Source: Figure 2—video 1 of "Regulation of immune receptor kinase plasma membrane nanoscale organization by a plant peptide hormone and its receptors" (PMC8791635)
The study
The authors image fluorescently tagged immune receptor kinases at the surface of living Arabidopsis thaliana cells by variable angle total internal reflection fluorescence microscopy (VA-TIRFM), and compare wild type with mutants lacking proteins that bind RALF signalling peptides. LRX3, LRX4 and LRX5 are such proteins, located in the cell wall.

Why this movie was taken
To compare BAK1, a co-receptor shared by several receptor kinases, in two genotypes. BAK1-mCherry is expressed from its own promoter in cotyledon epidermal cells of 5-day-old seedlings. Left panel (A): wild type, Col-0. Right panel (B): the lrx3 lrx4 lrx5 triple mutant. No peptide treatment is mentioned. The only marker is BAK1-mCherry; the single-channel signal is shown in false colour, apparently dark purple for low and orange to yellow for high. Images were taken at 2.5 frames per second (0.4 s apart); the printed clock runs from 1.0 to 20.6 s. Scale bar 2 µm.

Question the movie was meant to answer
How is BAK1-mCherry distributed at the cell surface, how does its signal behave over time, and does either differ between the two genotypes?

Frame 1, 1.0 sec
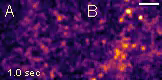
BAK1 is a single-pass plasma membrane receptor kinase. When a ligand such as flagellin peptide binds a primary receptor such as FLS2, BAK1's ectodomain completes the complex and the two kinase domains phosphorylate each other. Signalling therefore depends partly on where BAK1 sits in the membrane, and plant receptor kinases are known from other work to gather in nanodomains whose lateral movement the wall can restrain. LRX3, LRX4 and LRX5 bind RALF peptides in that wall, so the triple mutant tests whether this wall module also shapes the organisation of BAK1. Without added peptide, the movie probes the resting arrangement.

In wild type, BAK1-mCherry is spread unevenly across the membrane, as modest foci joined by a weak, mesh-like signal with depleted gaps. In the mutant, BAK1 is concentrated in brighter foci, some isolated and others crowded together over a locally raised background. Each focus is near the diffraction limit and probably holds several molecules, though its true size and copy number cannot be read here. The crowded zone could reflect real BAK1 enrichment, membrane lying closer to the coverslip, or vesicles just beneath the surface. One frame from one cell region per genotype shows neither stability nor a general genotype effect.

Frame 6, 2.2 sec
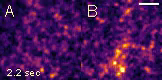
BAK1 holds some positions while its signal at others changes within a second, so the resting pattern combines lasting sites with rapid turnover. In the mutant, several foci along the edge of the crowded zone stay in place for all 1.2 s, and two lower ones brighten strongly without obvious travel. The haze around those two also rises while the upper haze stays about level, so BAK1-rich membrane or vesicles may be nearing the coverslip there, rather than one cluster recruiting BAK1.

One bright isolated mutant focus disappears within 0.4 s, whereas its neighbour stays bright and then dims over the next two steps. Plant receptors diffuse slowly (about 0.005 µm²/s for FLS2, PMC6601011), so dispersal alone seems too slow for the abrupt loss; a vesicle leaving the evanescent field is more likely, though blinking or bleaching of a few mCherry molecules is possible.

Wild type keeps a faint close pair in place, so persistence is not unique to the mutant. Its brighter signals are briefer: one focus flares only at 1.4 s, and two others build by 2.2 s.

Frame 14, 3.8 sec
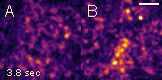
BAK1 keeps exchanging at fixed sites in both genotypes, gaining or losing signal in place rather than visibly travelling along the membrane. The clearest case is an isolated mutant site: the bright focus lost by 1.4 s returns at the same spot, within about 0.1 µm, faintly at 3.0 s and at near its former brightness by 3.4 s. A return this exact suggests a docking site, or one anchored carrier moving in depth. Fast delivery between frames is possible, slow recruitment by diffusion less so, and no vesicle marker decides it.

In the crowded zone, one of the two lower foci that brightened earlier stays intense until 3.4 s, then falls to a modest remnant by 3.8 s, while its partner persists. That site is therefore not a steadily growing BAK1 cluster; a vesicle probably moved out of the evanescent field, leaving some BAK1 behind. A focus beside the zone brightens, wavers and is nearly lost over the same last step.

Wild type does the same at lower intensity: a focus strengthens beside a recurring one while another fades. So far the genotypes differ more in BAK1 focus brightness and crowding than in whether turnover occurs.

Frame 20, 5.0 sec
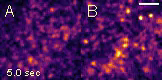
BAK1 now appears at mutant sites on two timescales, so more than one process may feed the foci. Near the isolated focus that became intense at 3.4 s, a second one is absent at 4.2 s and fully bright at 4.6 s. Both remain compact at 5.0 s. A BAK1-carrying vesicle that arrived and stayed tethered would fit, since freely mixing cargo should spread after fusion; BAK1 held in a cluster is also possible. The vesicle could have come from below or sideways along actin, because either would fit within one 0.4 s step. Another focus, far from the crowded zone, instead builds over two steps and then dims.

Within that zone, a bright lower focus fades by 4.6 s while the central and upper foci persist, so crowding outlasts individual sites.

In wild type, the close pair weakens and a recurring focus strengthens elsewhere. Turnover continues there, but without comparably bright, compact arrivals in this interval.

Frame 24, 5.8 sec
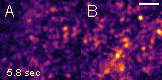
One of BAK1's brightest mutant spots vanishes just as a similar one appears nearby, so some may be mobile carriers while others stay fixed. Of the two isolated foci, one holds its place and intensity throughout, while the other vanishes between 5.0 and 5.4 s. In the same step an equally compact, bright focus appears about 1.8 µm away and stays there at 5.8 s. If it is the same object, it moved at about 4.5 µm/s, far too fast for receptor diffusion but within the 1 to 9 µm/s reported for myosin-linked puncta along actin in tobacco leaf epidermis (PMC8514473). An unrelated departure and arrival would look the same at 0.4 s sampling.

Elsewhere in the mutant, two foci fade over both steps, suggesting slower loss, dispersal or bleaching. The crowded zone's central focus dims and recovers in place, and its upper pair persists, favouring retained BAK1 there.

In wild type, a focus sharpens within a diffuse patch by 5.4 s and persists, while a previously strong one is lost. Local exchange thus continues there without such bright carriers.

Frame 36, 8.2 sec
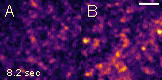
BAK1's brightest mutant foci do not share one fate, so a single mechanism is unlikely to explain them all. One isolated focus is still intense at 6.2 s and gone by 6.6 s, consistent with a vesicle leaving the evanescent field. The other holds its position through 8.2 s despite a brief dip, which fits a tethered vesicle or a retained BAK1 cluster.

At another mutant site, BAK1 signal rises, falls and then surges at 7.8 s, remaining high at 8.2 s. Repeated vesicle visits or small movements in depth could cause this; single-molecule blinking seems less likely at such brightness. In the crowded zone, the upper pair fades from 7.4 s and the central focus is weaker by 8.2 s, while lower foci strengthen, so enrichment there is redistributed rather than lost.

In wild type, two neighbouring foci become an elongated patch, which largely disperses by 7.0 s. A weak focus later returns nearby, suggesting a reusable site, though chance recurrence is possible.

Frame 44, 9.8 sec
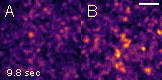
BAK1 in the mutant's crowded zone now separates into two pools, retained foci and a more easily lost diffuse signal. The broad haze among the lower foci thins sharply by 8.6 s and is sparse by 9.8 s, while BAK1 stays concentrated in a chain of foci. The upper pair, which had faded, returns as compact spots at 8.6 s, so irreversible bleaching cannot explain its dimming; local exchange or changes in membrane depth could. The central focus dips, then is bright and elongated by 9.4 s, perhaps as a second cluster forms or a vesicle arrives beside it.

Outside this zone, one intense focus collapses to a weak remnant between 8.2 and 8.6 s, and another stays intense until 9.0 s but is gone by 9.4 s. Both fit carrier departure. Two others hold position, favouring tethering or retention.

In wild type, BAK1 wavers at one site from 8.6 s and sharpens into a focus at 9.8 s, while another site weakens after 9.0 s. BAK1 therefore lingers at a wild-type site for at least 1.2 s, but dimly and alone; whether it is held there longer cannot yet be said.

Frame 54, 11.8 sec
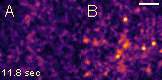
BAK1 in the mutant keeps gaining and losing signal at reused sites. An isolated focus beyond the crowded zone falls to a weak remnant at 11.0 s, then returns in place at 11.4 s far brighter than before. In the same step, a weak spot about 1 µm from the compact focus that has long held its place beside the zone becomes intense. The zone's central focus also surges, but its upper focus does not change and the lower-right focus slips, then falls clearly by 11.8 s. A field-wide focus shift is therefore unlikely; independent vesicle arrivals or small depth changes fit better, though neither can be confirmed here.

The upper and central foci persist while the lower group brightens at 11.0 s and then disperses into diffuse signal by 11.8 s. A curved patch beside it lasts only from 10.2 to 10.6 s, so BAK1 is held more firmly at some sites than others.

In wild type, the focus that sharpened at 9.8 s dims within 0.4 s and is lost by 11.0 s, so BAK1 was held there for only a couple of seconds. Another flares near the panel edge at 11.0 s and is largely gone by 11.4 s.

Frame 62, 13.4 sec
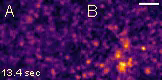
BAK1 in the mutant's crowded zone rebuilds where it had just dispersed. The lower group condenses from diffuse signal at 11.8 s into an elongated patch, then a compact focus by 13.0 s and the zone's brightest by 13.4 s, with a neighbour joining from 13.0 s. The upper focus peaks at 12.6 s and then dims, but it lies about 2 µm away, probably too far for receptor diffusion to supply the gain. Local vesicle delivery, clustering or membrane moving closer to the coverslip is likelier.

Outside the zone, the focus that became intense at 11.4 s disappears by 12.2 s as another appears about 1.5 µm away, remains at 12.6 s and is gone by 13.0 s. A carrier jump at nearly 4 µm/s could explain this. However, the new focus lies at the imaged edge, within about 0.2 µm of where a bright focus stayed from 5.4 to 9.8 s, so an independent return to a used site fits as well. The long-held focus beside the zone stays put, supporting tethering or retention.

In wild type, a diffuse patch loosens, then re-forms as a modest focus by 13.0 s, so site reuse is shared, at lower intensity.

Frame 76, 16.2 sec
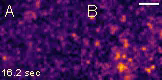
BAK1 in the mutant's crowded zone goes through another cycle of loss and recovery at the same site. The lower group loses its compact peak within one step, by 13.8 s, stays looser and dimmer through 15.8 s, then re-forms a bright focus by 16.2 s. Recovery favours local vesicle exchange, re-clustering or small depth changes over bleaching. Meanwhile the central focus, about 1.2 µm away, peaks at 14.6 to 15.0 s and then weakens sharply by 15.4 s, so a uniform focus shift is unlikely to explain both changes. A small neighbour emerges beside it from 15.0 s and persists, perhaps a separate BAK1 cluster or an arriving vesicle.

Outside the zone, the long-held focus keeps its position but dims at 16.2 s. The lower-right focus brightens by 15.4 s, then appears at 16.2 s as a close pair about 0.6 µm apart; a second spot was already present at 15.8 s, so fission cannot be inferred.

In wild type, BAK1 holds a modest focus from 15.0 to 16.2 s where none had been clear before, and returns by 16.2 s to the edge site that flared at 11.0 s. Brief retention and site reuse thus both occur there.

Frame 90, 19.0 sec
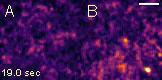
BAK1 in the mutant returns to an emptied site with more signal than before, so site reuse extends to the brightest foci. The lower-right pair becomes one elongated spot by 16.6 s, from merging or loss of one member. It is intense at 17.0 s, essentially gone at 17.4 and 17.8 s, then compact and bright in place at 18.2 s and still brighter by 19.0 s. That off-on cycle fits a BAK1-rich vesicle or endosome leaving and another arriving, or one moving in depth; gradual receptor recruitment fits poorly.

The long-held focus beside the zone weakens at 17.4 s, recovers at 18.2 s and is gone by 19.0 s. Its retention therefore had a limit, favouring a tethered carrier over a permanent cluster. A fainter focus on the zone's other side flares at 16.6 s and is lost by 18.6 s. In the zone, the central focus has largely gone by 16.6 s. The upper focus lasts to 18.2 s, then BAK1 is brighter about 0.5 µm away at 19.0 s. The lower group dims, rallies at 18.6 s and loosens amid spreading haze.

In wild type, BAK1 at the recurring edge focus spreads into a patch and fades by 18.2 s. A weak row of signal about 2 µm long at 19.0 s may be a chance alignment.

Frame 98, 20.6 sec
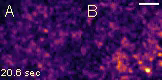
BAK1 in the mutant shifts between neighbouring sites again, and even the crowded zone's longest-used part proves leaky. The upper signal, bright at 19.0 s, drops within one step and remains a loose remnant through 20.6 s. A focus about 1.5 µm away, near the lost central site and close to its small former neighbour, strengthens to an elongated peak at 19.8 s, then loosens. Haze beside the lower group also thins, while the exceptionally bright lower-right focus holds position and intensity. Uniform defocus or bleaching therefore cannot explain these losses; local vesicle exchange, reclustering or small membrane movements could. Two small foci appear near the bright focus, one from 19.4 s and one from 19.8 s, and recur in place, probably new clusters or tethered carriers.

In wild type, the row of signal is gone by 19.4 s, supporting chance alignment. One compact focus appears at 20.6 s, but its lifetime is unknown. Both genotypes exchange BAK1 locally; the mutant region shown keeps brighter, more crowded foci, which alone does not establish altered mobility or signalling.

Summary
BAK1 is a plasma membrane co-receptor kinase, so its local concentration can influence which receptor complexes form. In both genotypes, BAK1-mCherry formed foci over a weaker uneven signal, and sites gained or lost signal within one or two 0.4 s steps. Wild-type foci were modest and mostly brief: one sharpened at 9.8 s and was lost by 11.0 s.

In the lrx3 lrx4 lrx5 mutant, BAK1 was concentrated in brighter foci, many within one crowded zone. That zone thinned to a chain by 9.8 s, rebuilt its lower group by 13.4 s, and was a loose remnant by 20.6 s. A compact focus beside it occupied the same site at 1.0, 5.0, 9.8 and 13.4 s, despite wavering, and was gone by 19.0 s. Another site emptied at 17.4 s, returned by 18.2 s and stayed bright.

Retention in clusters and exchange with vesicles probably both contribute. Average signal fell by about 13% in both panels, so bleaching may contribute to gradual dimming, but it cannot explain the recoveries.

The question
Partly answered. BAK1 is unevenly distributed and its signal fluctuates locally in both genotypes. In the regions shown, mutant BAK1 forms brighter, more crowded foci: above one common display level, about 4.6 per frame (2.1 outside the zone) against 0.2 in wild type. The fine BAK1 pattern also lasts longer in part of the mutant panel. The pattern similarity seen across 0.4 s is about 70% retained after 4.8 s in the lower half, in and outside the crowded zone, against about 40% in wild type. In the mutant's upper half it is also about 44%, so longer persistence is regional.

The movie cannot establish a general genotype effect, because it shows one region per genotype, and expression, membrane depth and endosomes could differ. A second untreated Col-0 recording from the study does contain occasional bright compact foci (about 1.5 per frame by the same criterion, if display scaling is comparable), so such foci are not exclusive to the mutant. At 0.4 s sampling, individual BAK1 molecules cannot be followed, so altered mobility remains unresolved, and signalling was not measured.

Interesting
1. BAK1 returns to emptied mutant sites: an isolated focus lost by 1.4 s is back within about 0.1 µm by 3.4 s, and the lower group (11.8 to 13.4 s) and lower-right focus (17.4 to 18.2 s) also recover. These could be docking sites, nanodomain scaffolds, or anchored carriers moving in depth. Recurrence is clear; its cause is uncertain. Imaging BAK1 with exocyst, clathrin and endosome markers, and comparing recurrence with randomised positions, would test this.

2. Bright mutant foci vanish as similar ones appear 1.5 to 1.8 µm away (5.0 to 5.4 s; by 12.2 s). Carriers moving at about 4 µm/s are plausible, since myosin-linked puncta average that speed in tobacco leaf epidermis (PMC8514473). Confidence is low: shuffling the arrival times still gives two or more such pairs about 8% of the time, and the second arrival is beside a previously used site. Faster imaging, with and without latrunculin B, could decide.

3. The mutant's crowded zone outlasts most of its foci and its enrichment shifts toward the lower group. It could be a BAK1-rich membrane region, an underlying endosome cluster, or membrane lying closer to the coverslip. Confidence in the pattern is moderate, in a genotype link low. A second membrane marker, varied illumination angles, many cells and LRX complementation would separate these.

